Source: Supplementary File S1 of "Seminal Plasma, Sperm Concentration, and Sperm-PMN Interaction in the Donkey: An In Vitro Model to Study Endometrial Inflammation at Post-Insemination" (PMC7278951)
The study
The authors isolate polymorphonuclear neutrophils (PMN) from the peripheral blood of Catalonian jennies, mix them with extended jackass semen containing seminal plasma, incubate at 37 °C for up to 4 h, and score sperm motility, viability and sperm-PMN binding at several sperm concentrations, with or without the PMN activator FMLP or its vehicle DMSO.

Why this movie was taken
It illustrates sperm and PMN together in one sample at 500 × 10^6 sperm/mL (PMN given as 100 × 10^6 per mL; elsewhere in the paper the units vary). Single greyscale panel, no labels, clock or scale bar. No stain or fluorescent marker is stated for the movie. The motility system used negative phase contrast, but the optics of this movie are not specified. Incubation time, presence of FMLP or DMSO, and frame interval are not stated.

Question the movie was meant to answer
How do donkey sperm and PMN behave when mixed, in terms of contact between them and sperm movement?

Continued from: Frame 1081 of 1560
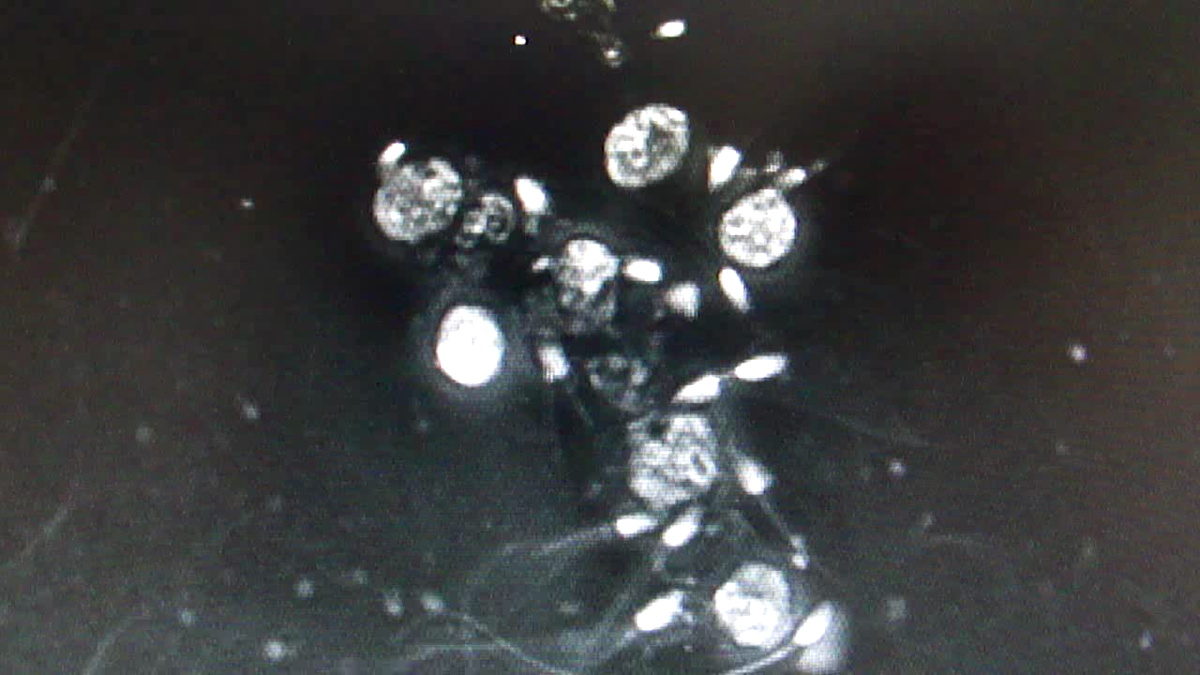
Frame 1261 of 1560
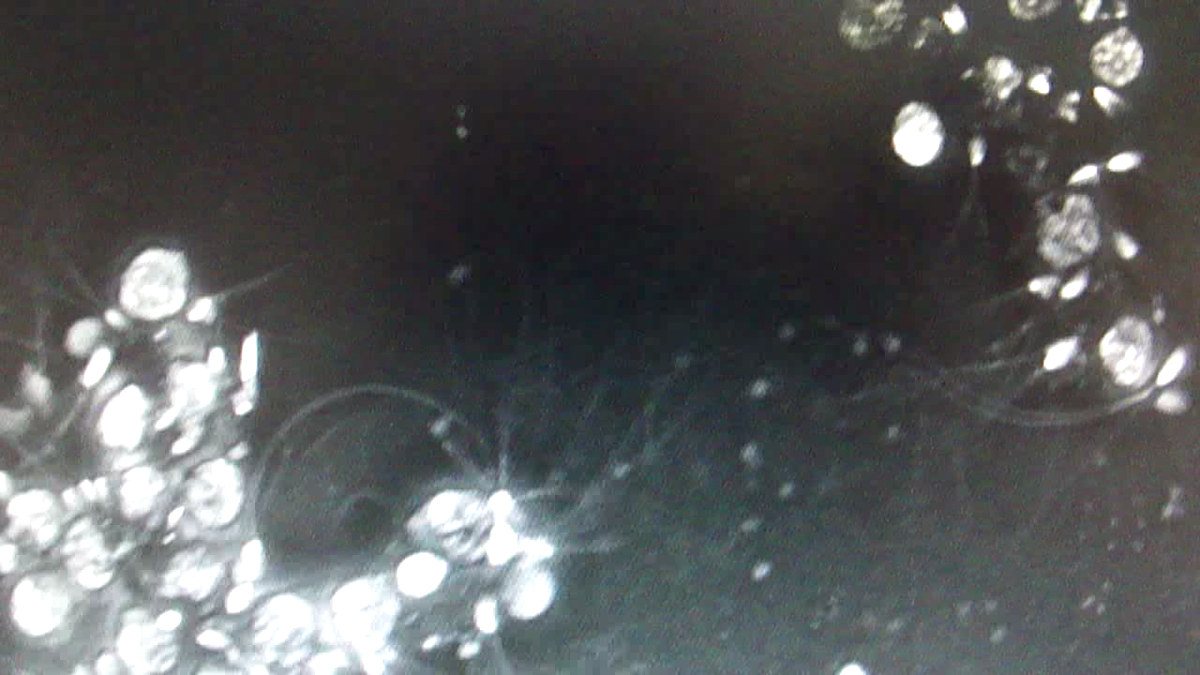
The PMN in both groups hold live sperm whose flagella are beating. In the second group, the tail of the sperm near the smooth, bright cell spreads from one straight line into an inverted V, and the long flagellum beneath the lowest PMN becomes several arcs. PMN outlines stay single, so this doubling probably records successive tail positions blended together. The same poses recur every 30 frames, as they did at the main cluster, so the two groups are being shown in one replayed clip.

As the main cluster comes back into view, the end of its side arm carries the same brush of radiating tails, converging on a tight knot of sperm heads against the terminal PMN. Because this is the same moment shown again, it does not show that the sperm stayed bound longer. Heads packed this tightly may also stick to one another, perhaps helped by NET strands, so PMN adhesion need not hold every sperm directly.

The ragged PMN look no further broken down, as expected over so short a clip, and no engulfment is visible.

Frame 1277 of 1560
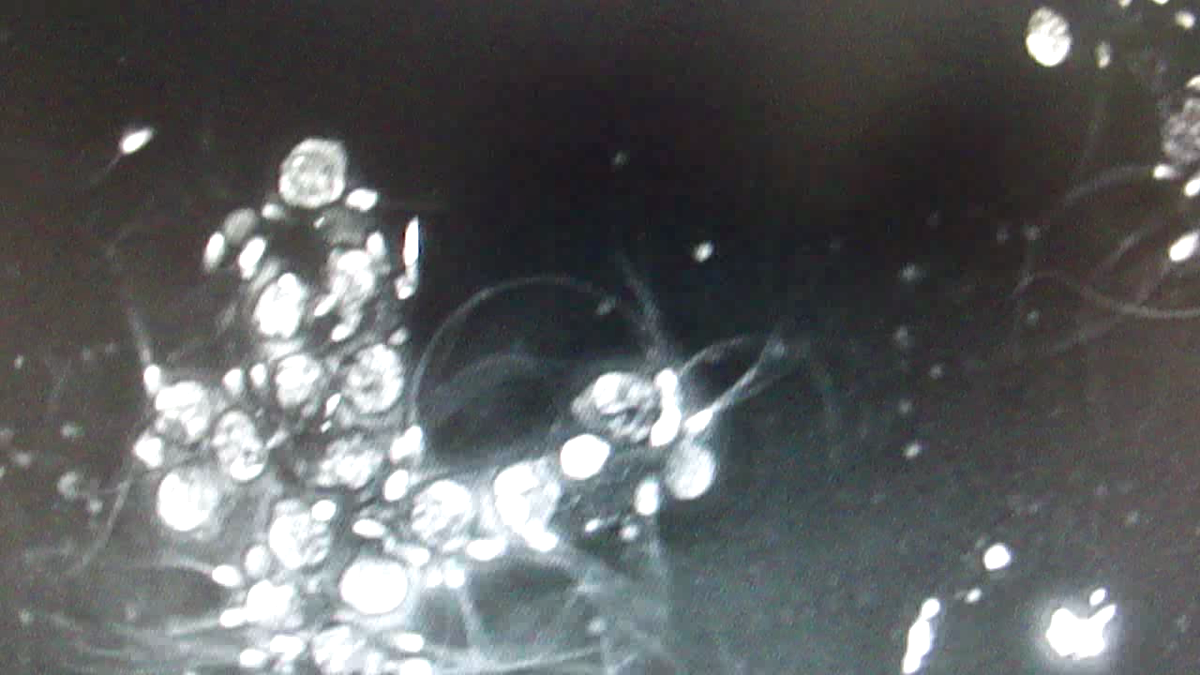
The main cluster's PMN hold live sperm in this passage too, seen from a moving view that covers about half of the replayed clip. At the tip of the side arm, the brush of flagella gathers into an outward bundle, opens into wide loops, then gathers again, while the knot of heads stays against the terminal PMN. On the outer flank opposite the arm, another tail swings from one side to the other around a nearly stationary head. These are the same strokes shown before, so they illustrate flexible anchoring without lengthening the record of it.

One long arc between the arm and the cluster barely moves while its neighbours sweep. It is probably a flagellum that is immotile or held along its length, though a DNA strand is possible.

At the upper flank, the outer head is missing at first because it has already left; it reappears beside its neighbour when the clip restarts, so this is no sign of a tether. A free sperm swims head-first toward the cluster's upper end, so not every motile sperm is bound; no capture or engulfment is visible.

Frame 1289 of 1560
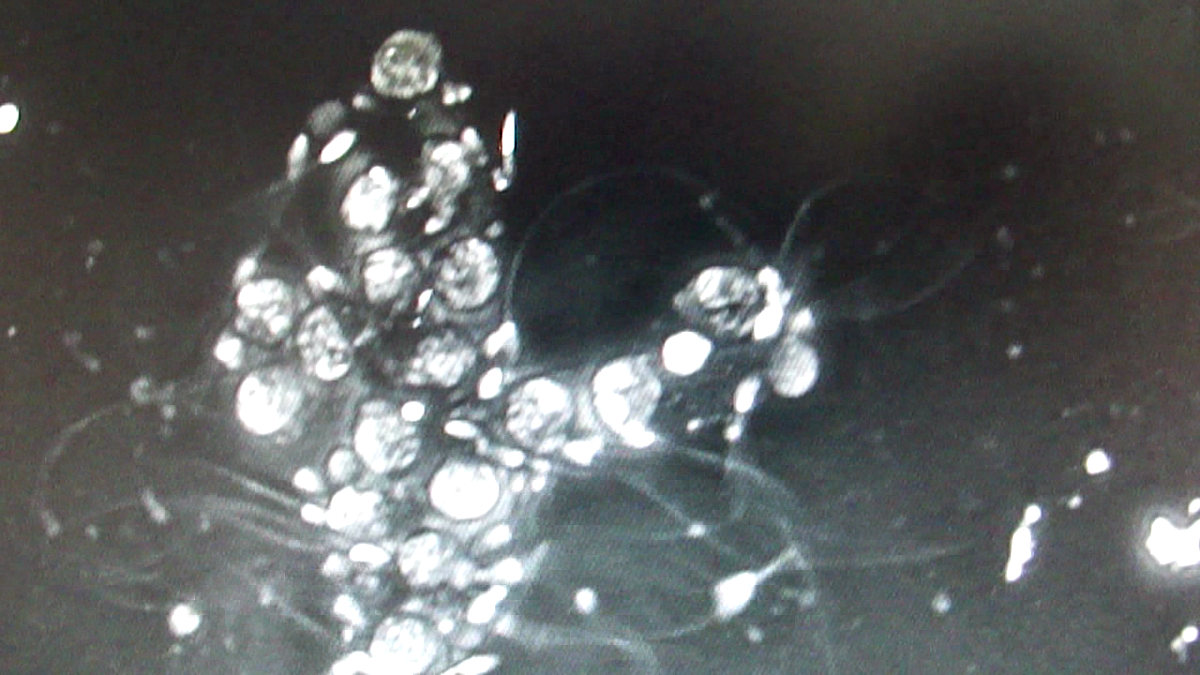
The PMN cluster does not catch every sperm that comes near it. The free sperm approaching the upper end slips past the topmost PMN without stopping and is soon out of view. A second free sperm swims head-first in from the debris, covering roughly four to five PMN diameters, and ends beneath the side arm, where its path overlaps the tethered flagella. It has not reached a PMN body, so capture is not shown; beating tails may deflect or entangle newcomers, or it may lie at another depth. It follows the route seen in every earlier cycle and is probably the same cell replayed, so it adds no further encounter to the count.

The tethered sperm keep beating: the flagella at the arm's tip go from a tight bundle to widely spread arcs while their heads pivot against the terminal PMN. The long arc beside the arm keeps its curve as a neighbouring flagellum sweeps past, consistent with an immotile or held tail, or a strand.

Both upper-flank heads are still side by side here, the outer one with its tail sweeping. PMN remain rounded, with no engulfment visible.

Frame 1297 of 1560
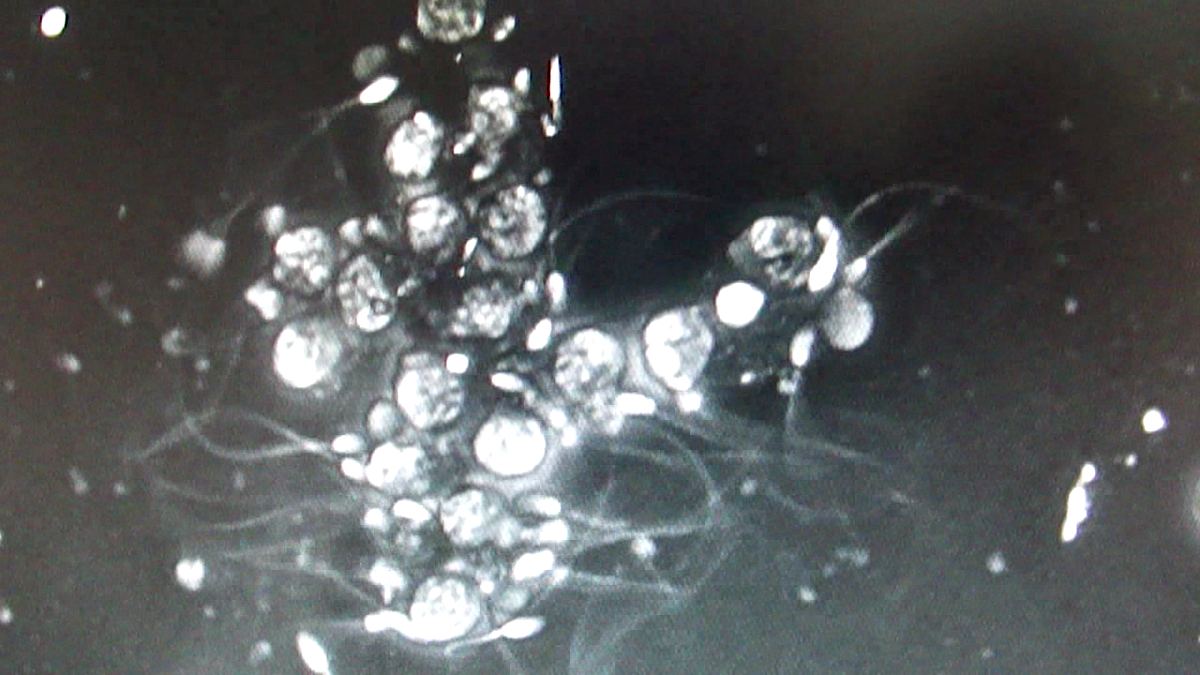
The PMN cluster keeps its head-anchored sperm while a weaker contact at its edge gives way. At the upper flank, the outer sperm leaves its neighbour's side and travels head-first outward, then curves down along the flank, ending as a blurred body about three PMN diameters away. Its pace is of the same order as the free swimmer's, about a third to half a PMN diameter per frame, so its own flagellum probably drives the departure. A thin line still runs back to the neighbouring head. The span is plausible for one trailing flagellum, so the tail may simply overlap the neighbour; a tail or DNA strand caught there would look similar. This is the departure seen since the first frames, not a second release.

The newcomer beneath the side arm is not captured: it moves on head-first, away from the arm, and is no longer visible.

The long arc beside the arm keeps its curve through the departure, while a shorter flagellum near its base changes pose and two sperm heads there separate briefly. The sweeping tail and the still arc therefore appear to be different structures.

The PMN stay rounded, with no engulfment visible.

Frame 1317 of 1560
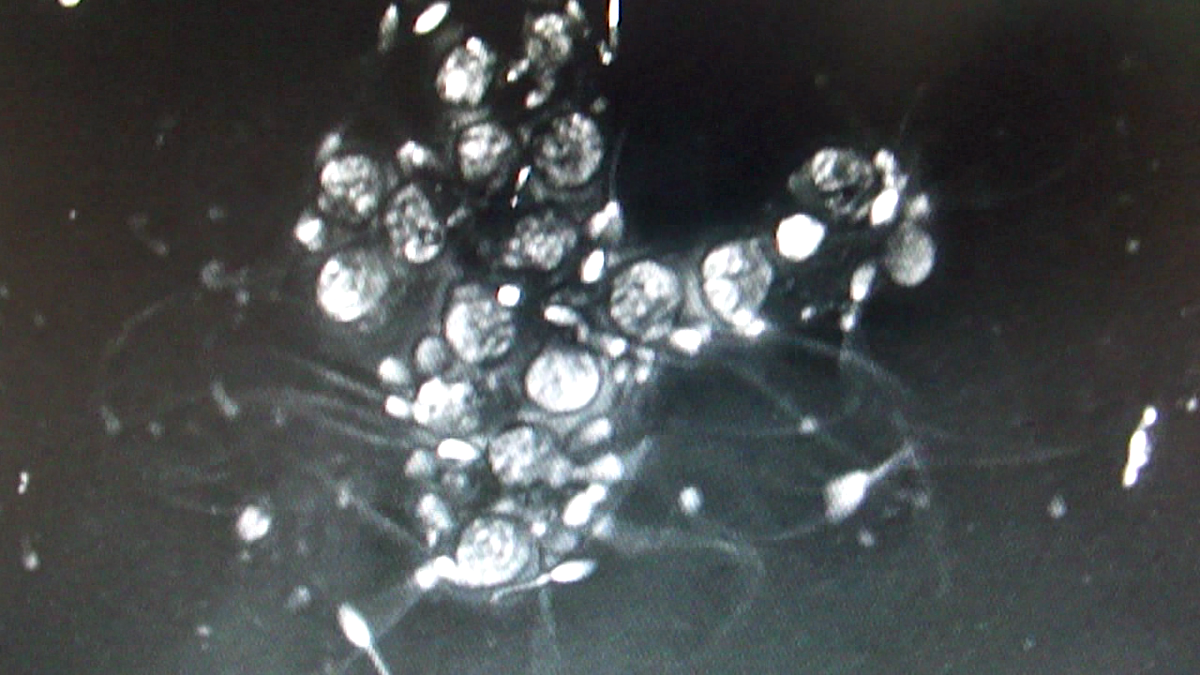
The PMN still hold their sperm at flexible contacts while a free sperm swims past. In the angle between the main cluster and the side arm, the sperm head beside its PMN looks narrow, then broad, and the broad state is partly two heads lying together. A flagellum from this spot shifts between an outward arc and nearly upright as the long, still arc stays beside it. Lower down, the tails go from tight loops to a wide spread while their heads stay in place.

A free sperm swims head-first in from beyond the debris, covers about five PMN diameters and ends beneath the side arm. It touches no PMN body, so capture is not shown.

The outer upper-flank head is abruptly back beside its neighbour, and the blurred body is gone. Since the new swimmer also repeats the earlier entry route, the clip has restarted despite the moving view; the return is not evidence of recoil, and whether the departing sperm's tail stays caught remains open. No engulfment is visible.

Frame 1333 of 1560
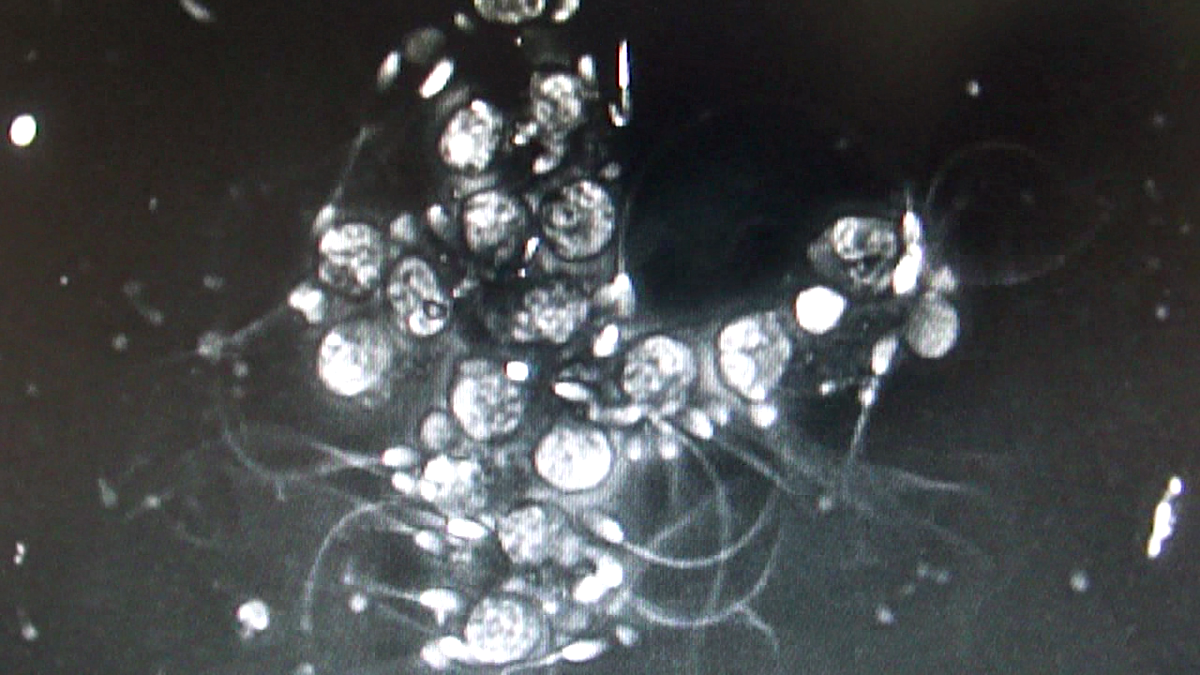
The PMN hold the sperm that are already anchored, while a free sperm passes them by. The swimmer beneath the side arm is not captured: its head leads down and away, its flagellum trailing back toward the arm, and it is gone by the last third of the interval. Tails that seemed to join it to the cluster were probably only overlapping.

At the outer end of the arm, sperm heads pivot beside the terminal PMN between oblique, flattened and upright, and a flagellum throws a wide outward loop. Under the arm's base, smeared tails resolve into broad arcs, each leading back to a nearly fixed head. This is dynein-driven bending working against a flexible contact.

The outer upper-flank head again leaves, a blurred body appears farther down the flank, then the head is abruptly back. This sequence repeats the earlier one, so it is probably replay and adds no second detachment. The PMN stay rounded, with no engulfment visible.

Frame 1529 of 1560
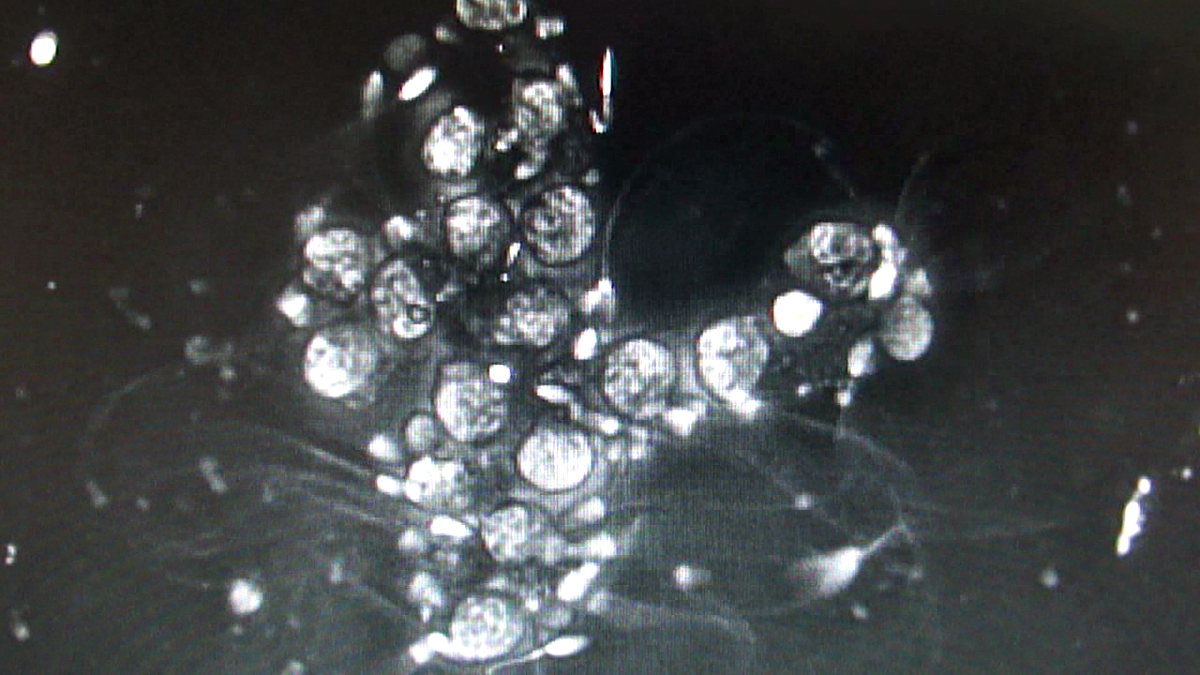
The PMN hold live sperm by flexible contacts through repeated showings of the same clip, while an unbound sperm swims freely. In the angle between the main cluster and the side arm, one flagellum goes from nearly upright to a wide arc across the gap while the head at its base stays put. A second, longer arc above it hardly moves; it spans five to six PMN diameters, a plausible length for one flagellum that is immotile or held, or for a strand. At lower left, tails change from strong curves to broad, smeared sweeps without freeing their heads.

A free sperm comes in past the debris head-first, its tail trailing, and ends beneath the side arm. It touches no PMN body, and its path matches earlier swimmers, so this is probably the same cell replayed and capture is not shown.

Both upper-flank heads are present in this frame, although the outer one leaves and is reset in each cycle. The dark-rimmed body in one PMN is unchanged. Sperm are immobilised by attachment without loss of tail motility; engulfment, NET release and the moment of binding remain unseen.

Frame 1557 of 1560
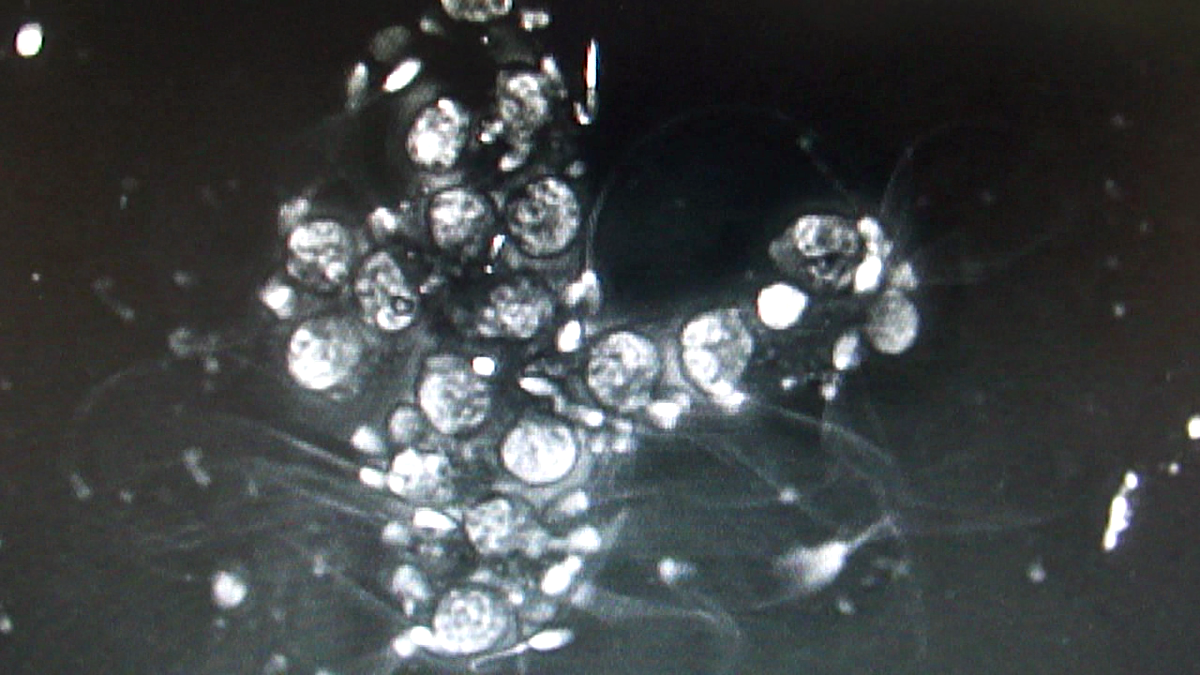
The PMN keep their sperm anchored while the tails beat, and the last frames are one more showing of the same clip. The swimmer beneath the side arm leaves downward and is gone by about frame 1538. Near the end, a sperm comes in past the debris and reaches the same place in the same pose without touching a PMN body. The tethered flagella go from broad sweeps to tight loops and back, and a head beside a central PMN turns compact and bright, then broad and dim, from rocking or from two overlapping heads separating.

At the upper flank, the outer head leaves and a blurred body appears lower down, then the head is back beside its neighbour. So many unrelated cells recovering matching poses together shows replay, not a biological cycle or return to an earlier state. The movie therefore contains one passing swimmer beneath the arm and one departure at this flank, and cannot measure how often sperm escape capture or how long binding lasts. No engulfment is visible.

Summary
Neutrophils (PMN) hold live sperm, mostly by the head, so the flagella keep beating without carrying the cells away. The whole movie replays one clip about 30 frames long, probably filmed from a screen while the view moves. Frames 1–1560 therefore show the same short moment many times, first over the main cluster, then over a second, looser group (in view about frames 833–1277), then over the main cluster again. The PMN are already clustered with sperm at frame 1, so assembly was not seen.

Within that clip, anchored flagella sweep, loop and straighten while their heads rock or pivot beside the same PMN, indicating flexible contacts. Not every contact lasts: the outer sperm at the upper flank swims head-first away from a neighbouring head, about three PMN diameters by the clip's end (frames 1289–1297), and a sperm in the second group probably lifts off its PMN. Both are abruptly reset when the clip restarts. One free sperm crosses beneath the side arm and leaves, without touching a PMN body. PMN show no crawling, spreading or engulfment, as expected over so little real time.

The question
The movie answers partly. It clearly shows that many sperm are held against PMN while still motile: frames 1, 541 and 1297 show flagella leading back to heads in the main cluster, and frame 1081 shows heads beside PMN in the second group. This agrees with other donkey work, where few sperm are engulfed and most stay on the PMN surface or in a halo around it (PMC8153123). It also shows unbound sperm swimming, and one sperm leaving the cluster's edge. It does not show first binding, engulfment or NET release. It cannot give binding rate or duration, since the independent record is about 30 frames of unknown interval. With no comparison sample, effects of sperm concentration, seminal plasma, FMLP or DMSO cannot be judged.

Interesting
1. The outer upper-flank sperm leaves its neighbour at a pace of the same order as the free swimmer's (frames 1289–1297). A contact may have given way to a working flagellum. I am fairly sure of the departure, less sure of what held it, since it lay beside another sperm and its tail may still be caught. In equids, seminal plasma is reported to free some attached sperm (PMC13405748). Continuous timestamped imaging with membrane and DNA dyes, with and without DNase, would test this.

2. A long arc between the side arm and the cluster hardly moves while a flagellum beside it sweeps (frames 1277–1297). It may be an immotile or held tail, or a DNA strand. Confidence is good for its stillness and low for its identity. A DNA dye and an axoneme label would decide.

3. The second group mixes compact PMN, ragged vesicle-filled PMN and a bright cell without visible sperm (frame 1081). Binding may depend on activation or death, or the bright cell may be another leukocyte. Confidence is low to moderate, since focus and overexposure contribute. Viability, neutrophil and citrullinated-histone labels with sperm counts per cell would test this.

